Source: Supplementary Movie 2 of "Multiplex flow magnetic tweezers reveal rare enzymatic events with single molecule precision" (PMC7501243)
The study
The authors built flow magnetic tweezers, which stretch and twist many single DNA molecules at once, and use them to study purified E. coli DNA gyrase, an ATP-driven topoisomerase. No cells are filmed. Each DNA (about 21 kb, contour length 6.8 µm) is fixed to glass at one end and to a 1 µm magnetic bead at the other. Flow pulls the bead sideways; rotating magnets above twist the DNA.

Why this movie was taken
It shows one representative molecule through a full experiment. Left: the bead in dark field (about 1.56 µm per pixel). Right: three plots against time (0 to about 2,300 s): flow rate (µl/min, negative means reversed flow), magnet rotation (turns; positive overwinds, negative underwinds) and DNA extension (µm, from bead tracking; its sign follows the side the bead lies on). Flow and rotation are changed to test the tether, gyrase is added during the run, and the magnet is later rotated continuously at 480 rpm for four minutes. Captions such as "Low Force" appear. The description mentions no drug; the exact time of gyrase arrival is not given.

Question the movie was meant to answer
How does the length of one DNA molecule respond to flow, to twisting and to gyrase?

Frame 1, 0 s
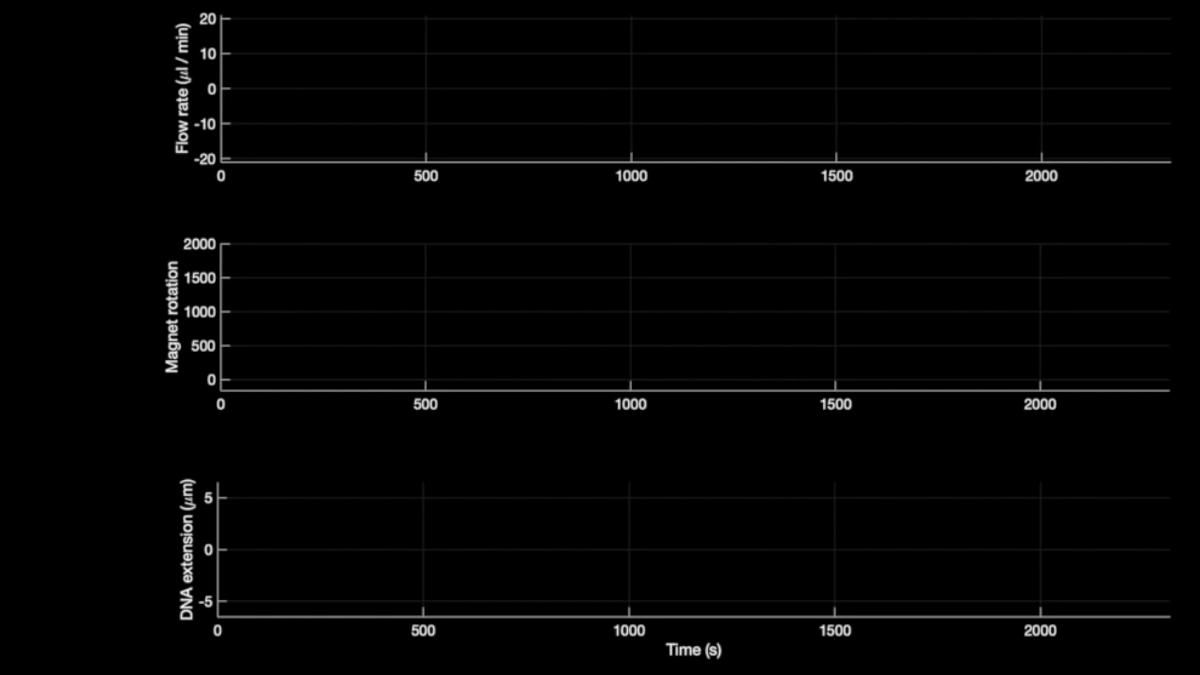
The system is a single DNA double helix held so that its length reports its topology. Flow drag on the bead stretches the roughly 21 kb molecule, and the magnets set the bead's rotation. If both strands are intact and firmly anchored at each end, imposed turns cannot escape: they change the linking number, and beyond a threshold the helix buckles into plectonemes that draw the bead toward its anchor. From other tweezers work, low force lets either direction of twist shorten DNA, whereas at higher force underwound DNA tends to melt locally and stay long. A nicked molecule would swivel and ignore rotation.

E. coli gyrase, an A2B2 enzyme, is known to wrap DNA in a positive crossing, cut one duplex, pass another through and reseal it, lowering linking number by two per cycle. With ATP it removes positive supercoils and then adds negative ones. The planned 480 rpm for four minutes would add about 1,920 turns, close to one per native helical turn, so staying extended would require roughly four cycles per second in total.

No trace is plotted yet and no bead is discernible, so the molecule's extension, torsional integrity and enzyme occupancy are unknown; gyrase is due later in the run.

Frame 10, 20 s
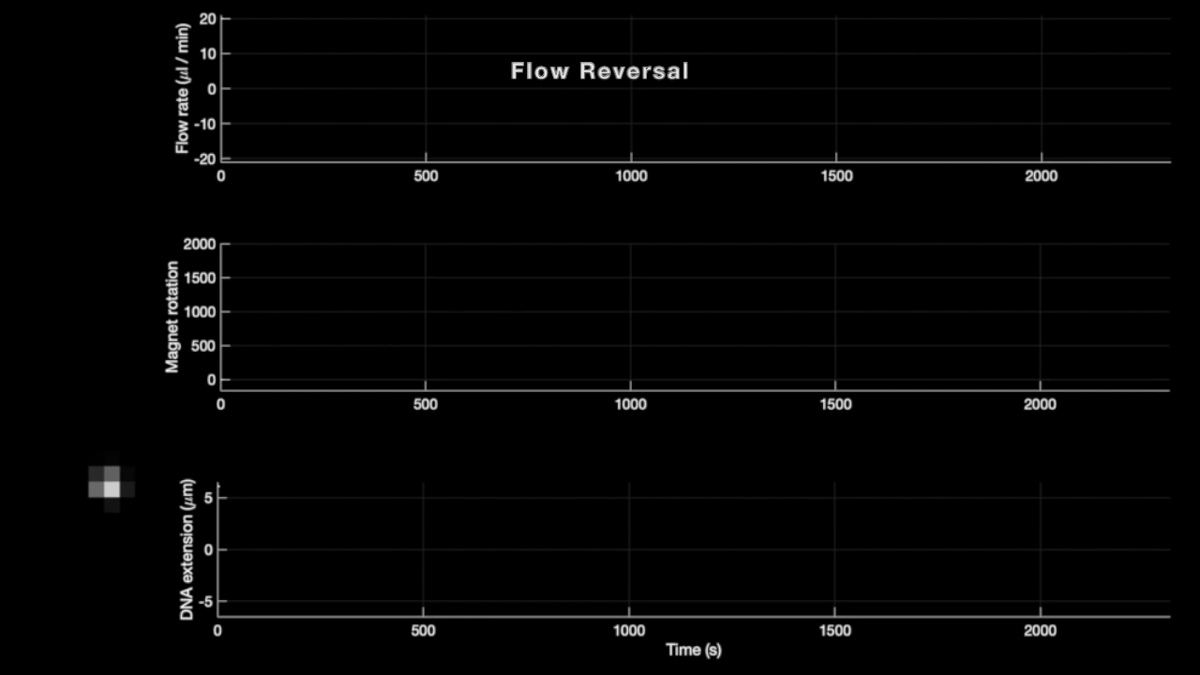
The DNA appears to be held nearly straight by flow drag, and no response has begun. The bead that reports its far end is now visible and stays in one place; its brightening matches the caption's fade-in, so it says nothing about the molecule. A barely visible first mark on the extension plot sits near +6 µm. If that is the trace, the helix is at roughly 90% of its 6.8 µm contour length, which a worm-like chain would reach at about 2 pN, with most thermal bending pulled out. The plotted record has hardly left time zero, so little experimental time has passed.

The "Flow Reversal" caption announces the first test, but the bead has not crossed over. A mobile single tether should swing to a mirror-image position about 12 µm away, locating its anchor at the midpoint; a stuck bead would not move. Reversal alone cannot reveal a nick, so torsional integrity and gyrase activity remain untested.

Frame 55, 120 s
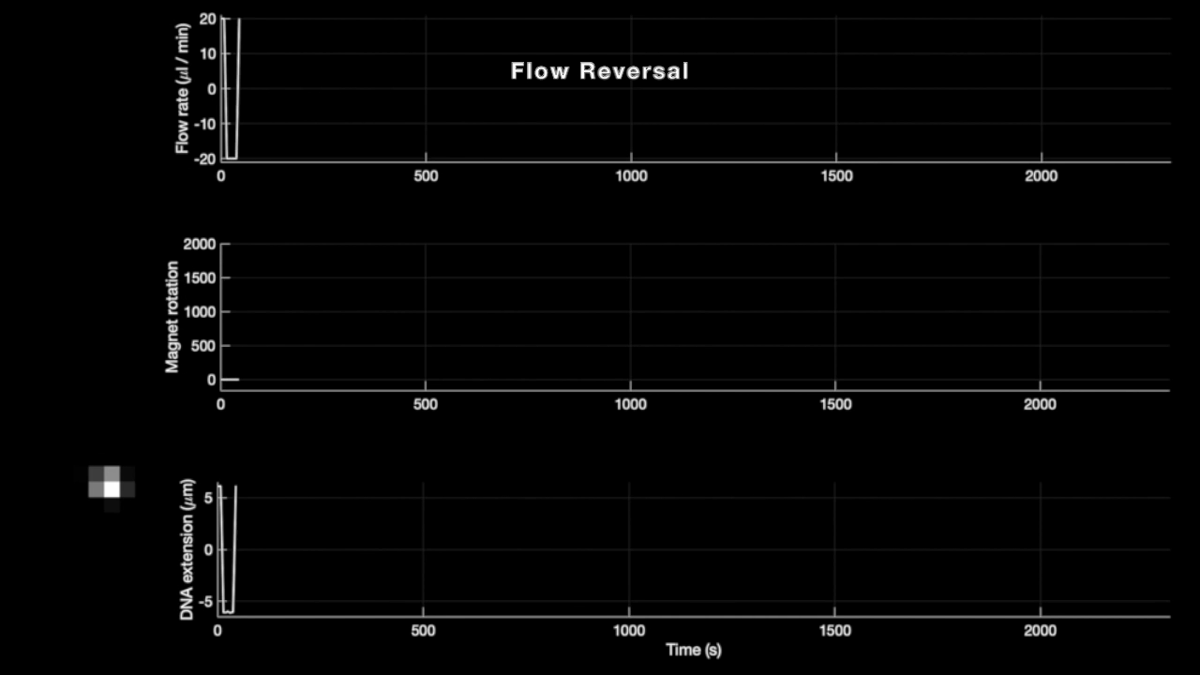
The DNA has passed the flow test: it behaves as a freely pivoting tether. When flow goes from +20 to −20 µl/min, drag carries the bead over the anchor, and the DNA goes from about +6.1 to −6.1 µm, holds there for roughly 25 s, then returns to its starting extension when flow is restored. The bead itself jumps about 12 µm and comes back, so it is not stuck to the glass.

Zero on this axis may simply be the midpoint between the two positions, so the useful measure is half the span: about 6.1 of 6.8 µm. That supports the earlier estimate of roughly 90% extension near 2 pN, as expected for one full-length molecule. Equal extension before and after suggests no lasting sticking or slipping at the anchor.

The plot clock reads only about 45 s, and rotation has stayed at zero. A nicked helix, or two DNAs sharing the bead, could still look much like this; twisting must separate them. Nothing here reports gyrase.

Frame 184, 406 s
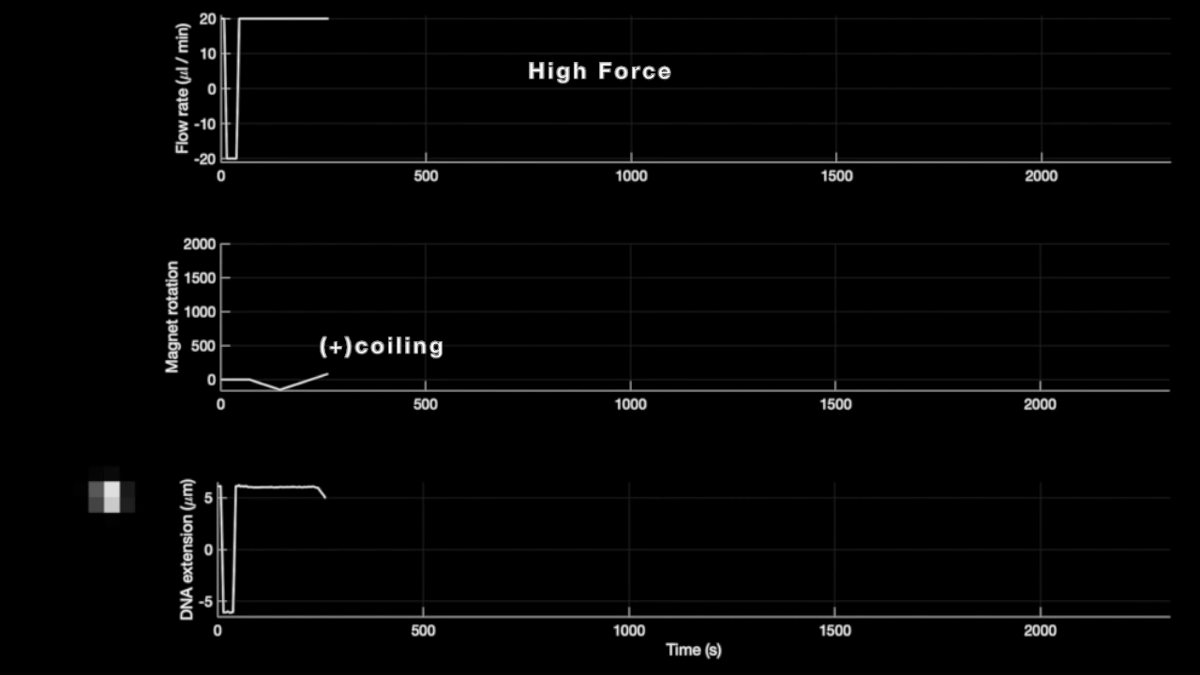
The DNA now shows that it is torsionally constrained and chirally selective, as a single intact duplex should be. With flow held at +20 µl/min (the high-force condition), the magnets unwind it at about 2 turns per second to roughly −150 turns, and it stays near 6 µm. When rotation reverses, length holds back through zero and then breaks downward near +45 turns, reaching about 5 µm by roughly +80. The bead shifts toward its anchor.

Underwinding to −150 turns is about −7% of roughly 2,000 native turns, so the strands probably separate locally, absorbing the turns without coiling. Overwound DNA instead stores torque as twist until buckling is cheaper; the sharp kink probably marks plectoneme formation, after which each added turn costs some 20–30 nm.

This resolves the earlier ambiguity: a nicked tether would ignore rotation, and two braided DNAs should shorten in both directions. Accumulating positive supercoils also argue against any gyrase keeping pace with even this slow winding.

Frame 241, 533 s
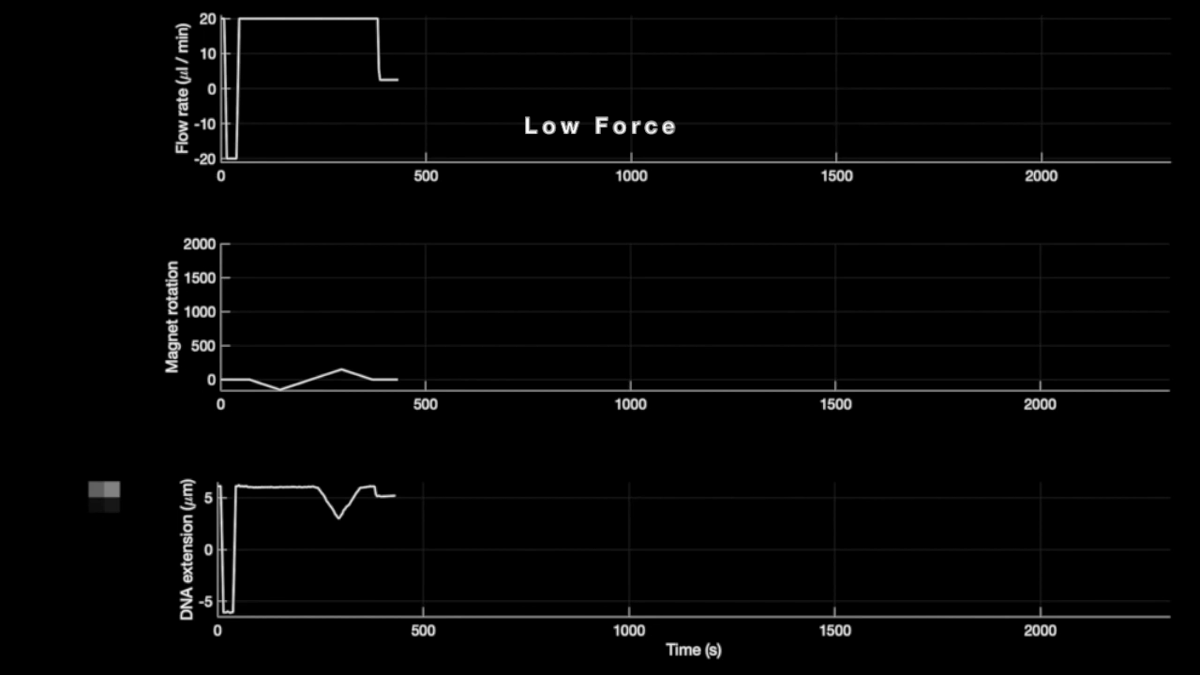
The DNA takes up and gives back supercoils reversibly, then slackens when its tension is lowered. Winding on to about +150 turns pulls the molecule down to about 3 µm, a loss near 29 nm per turn beyond buckling, which agrees with the earlier plectoneme estimate. As the magnets unwind it, length recovers almost symmetrically, regaining about 6.1 µm near +40 turns and staying there to zero. The plectonemes probably shrink turn by turn. Returning to the same length at the same rotation means no net linking number was lost, so neither strand was nicked, the anchors did not slip, and there is no sign of topoisomerase activity.

With rotation at zero, flow then falls from 20 to about 2.5 µl/min and the DNA settles near 5.2 µm. Without twist, this shortening is probably entropic: weaker drag lets thermal bends return. A worm-like chain gives roughly 0.4 pN here, where underwinding, not yet tested at this force, should also form plectonemes.

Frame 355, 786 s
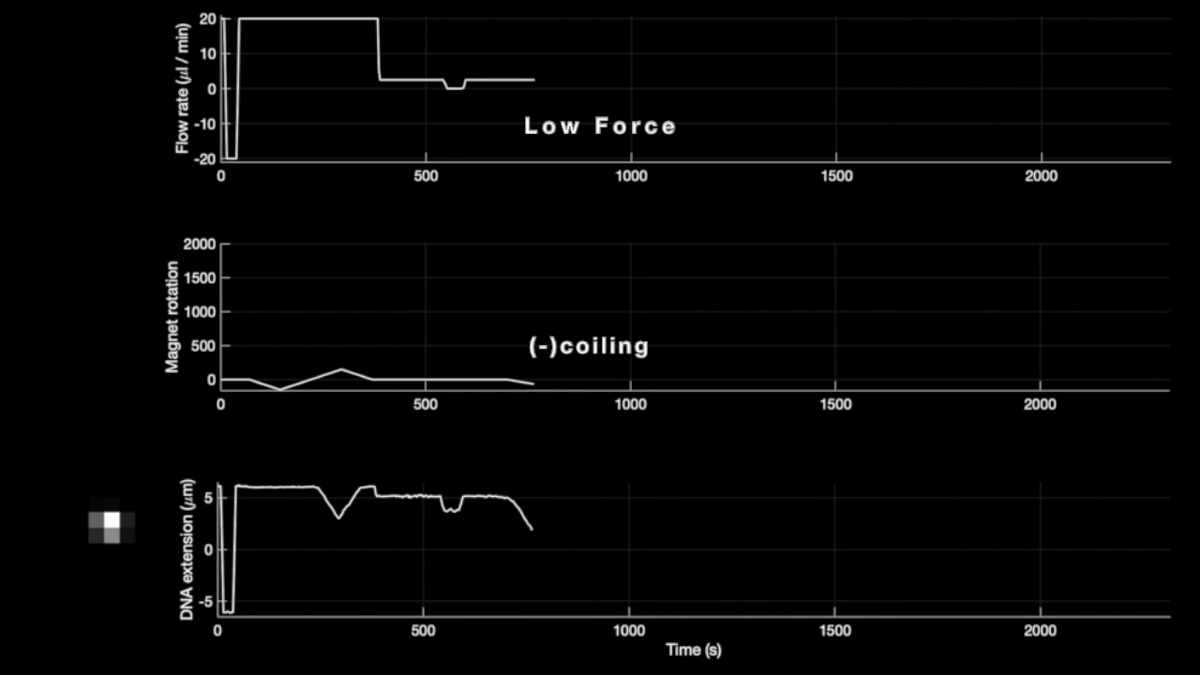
The DNA now coils when underwound, confirming the low-force prediction. With tension near 0.4 pN, the magnets turn it negatively at roughly 1 turn per second, and within a few tens of turns it falls from about 5.1 to 2 µm while the bead moves toward its anchor. At high force, twice this underwinding left length unchanged; here writhing into plectonemes is probably cheaper than separating strands, since in other tweezers work underwound DNA begins to melt only above about 0.5 pN (PMC4625975). Between about −35 and −70 turns the loss is near 60 nm per turn, about twice the earlier 29 nm, as expected because weak tension permits wider plectonemic loops.

Before that, a pause to zero flow let the DNA slacken reversibly to about 3.7 µm, and it regained 5.2 µm when flow resumed. It did not collapse fully, perhaps because of residual flow or a sideways magnetic pull. The pause could mark a buffer change, but gyrase supercoiling with ATP should shorten slack DNA without rotation. Length stayed flat until winding began, so there is no sign of activity yet.

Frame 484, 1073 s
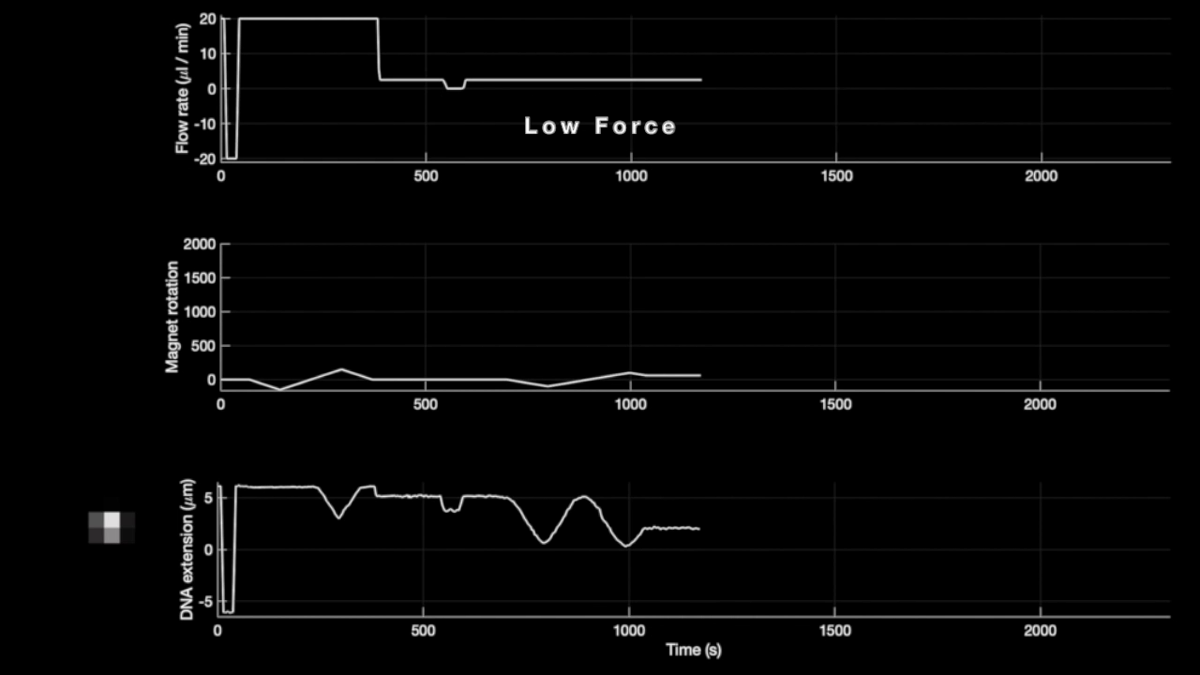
The DNA completes a nearly symmetrical coiling test at low force, and is then parked with positive supercoils. Underwinding to about −100 turns pulls it down to roughly 0.6 µm; reversing the magnets lets it lengthen to about 5.1 µm near zero rotation, and overwinding to about +100 turns shortens it again to about 0.3 µm. At this tension, plectonemes of either handedness probably form more cheaply than the strands separate, so the chirality seen at high force is almost lost. Recovery to nearly the starting length near zero turns argues against nicking or lasting surface sticking.

The magnets then back off to +60 turns, the molecule regains about 2.1 µm, and it holds there for about 130 s on the plot clock. This steady length shows no detectable topoisomerase activity. The parked state is probably the prepared gyrase substrate: about 30 cycles at two links each would relax it, lengthening the DNA, before negative supercoiling shortened it again.

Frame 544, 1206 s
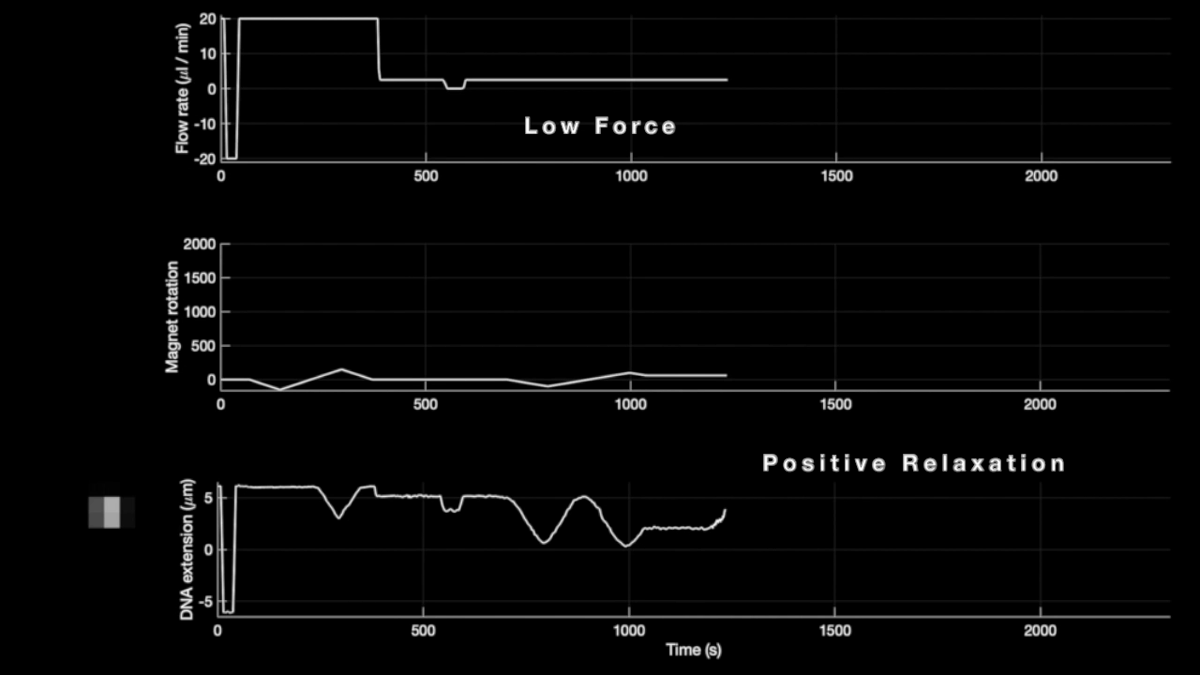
Gyrase has probably reached the DNA and begun removing its positive supercoils. With rotation parked at +60 turns and flow unchanged at 2.5 µl/min, the molecule leaves its 2.1 µm plateau at about 1,195 s on the plot clock and lengthens to about 3.8 µm by 1,235 s. The bead moves away from its anchor, and the caption reads "Positive Relaxation".

Read against this molecule's own winding curve, where a turn costs about 60 nm, this releases about 30 links, or some 15 strand-passage cycles of two. The rise starts slowly, slows again near 2.8 µm, then steepens to about 1.5–2 turns per second. The acceleration may reflect more enzymes arriving with the flow, or bursts separated by pauses. One E. coli gyrase is credited with 1–2 supercoils per second (PMC7038939), so a single enzyme could suffice; one length trace cannot tell which.

A nick would have freed all the twist at once, toward 5.1 µm. Binding alone could sequester positive turns by wrapping, but would need dozens of enzymes. About 30 turns remain, so shortening after full extension would confirm ATP-driven negative supercoiling.

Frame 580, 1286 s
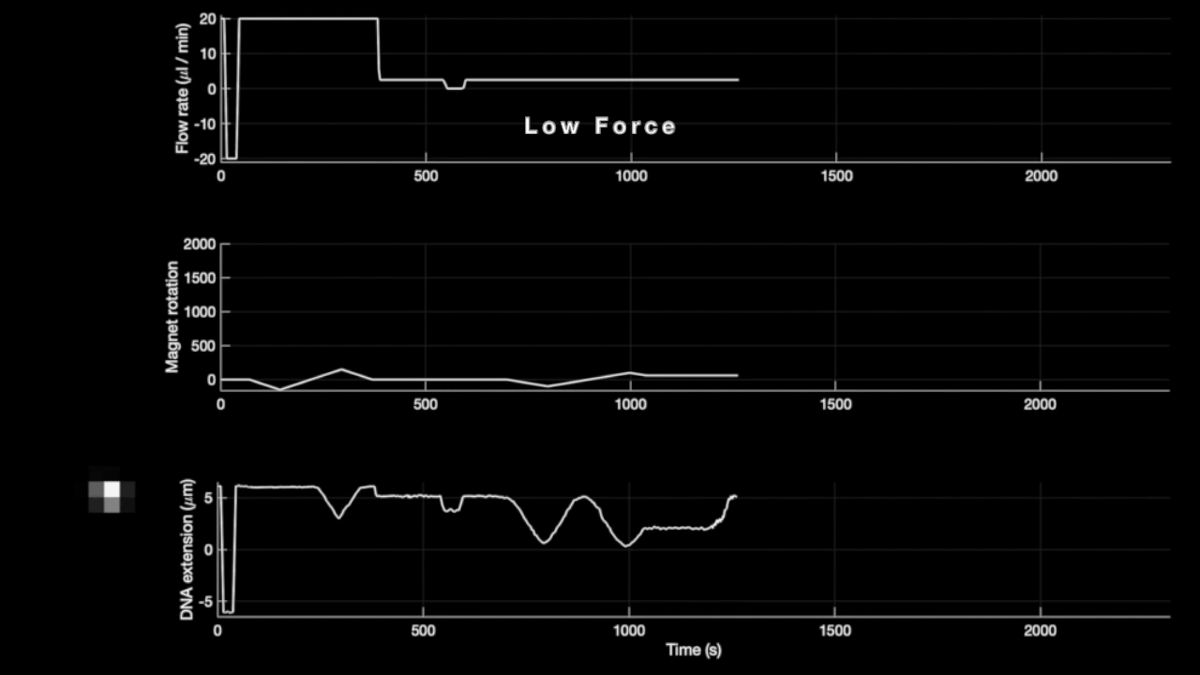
Gyrase has probably finished removing the positive supercoils, and the DNA is torsionally near neutral although the magnets still hold +60 turns. At unchanged flow, the molecule lengthens from about 3.8 to 5.1 µm by roughly 1,250 s on the plot clock, then stays level to about 1,263 s. That matches its untwisted length at this tension. Because the winding curve flattens near its top, the last 1.3 µm represents about 30 turns, lost at around 2 per second, or one strand-passage cycle per second in total. There is no sign of slowing until the top.

The plateau does not show that catalysis has stopped. Near zero supercoiling, the earlier winding curve was rounded and nearly flat, so gyrase could be introducing its first negative turns without a visible change in length. Full recovery also argues against many enzymes holding DNA wrapped, since each wrap should hide roughly 40 nm. Relaxation alone needs no gyrase-specific activity, and a late nick would also leave the DNA extended; shortening without magnet rotation would separate these.

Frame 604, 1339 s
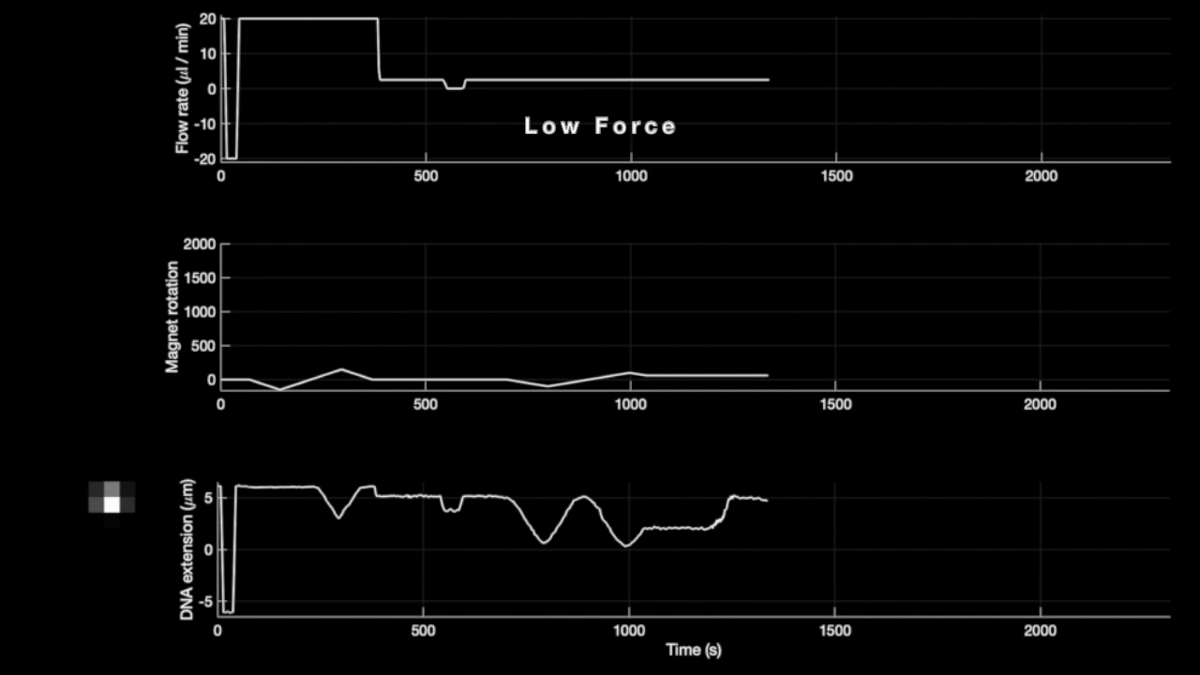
Gyrase is probably now introducing negative supercoils, much more slowly than it removed positive ones. With flow and the +60-turn magnet setting unchanged, the DNA stays near 5.1 µm and then sags to about 4.75 µm by 1,335 s on the plot clock, mostly toward the end; the bead's light shifts by part of a pixel, consistent with this.

In the earlier winding test, a loss this size took very roughly 15–20 negative turns. Over some 80 s, that is about 0.2 links per second, or one strand-passage cycle every ten seconds, against one per second during relaxation. A slower rate fits other work, in which gyrases remove positive supercoils considerably faster than they add negative ones (PMC12903076, mycobacterial enzymes): positive plectonemes probably present ready-made crossings, whereas on relaxed DNA gyrase must wrap a positive crossing itself and use ATP to drive passage.

A nick alone would leave the DNA fully extended, so this favours gyrase. But the drop is small, and drift or about nine newly wrapped enzymes could mimic it; continued shortening would decide.

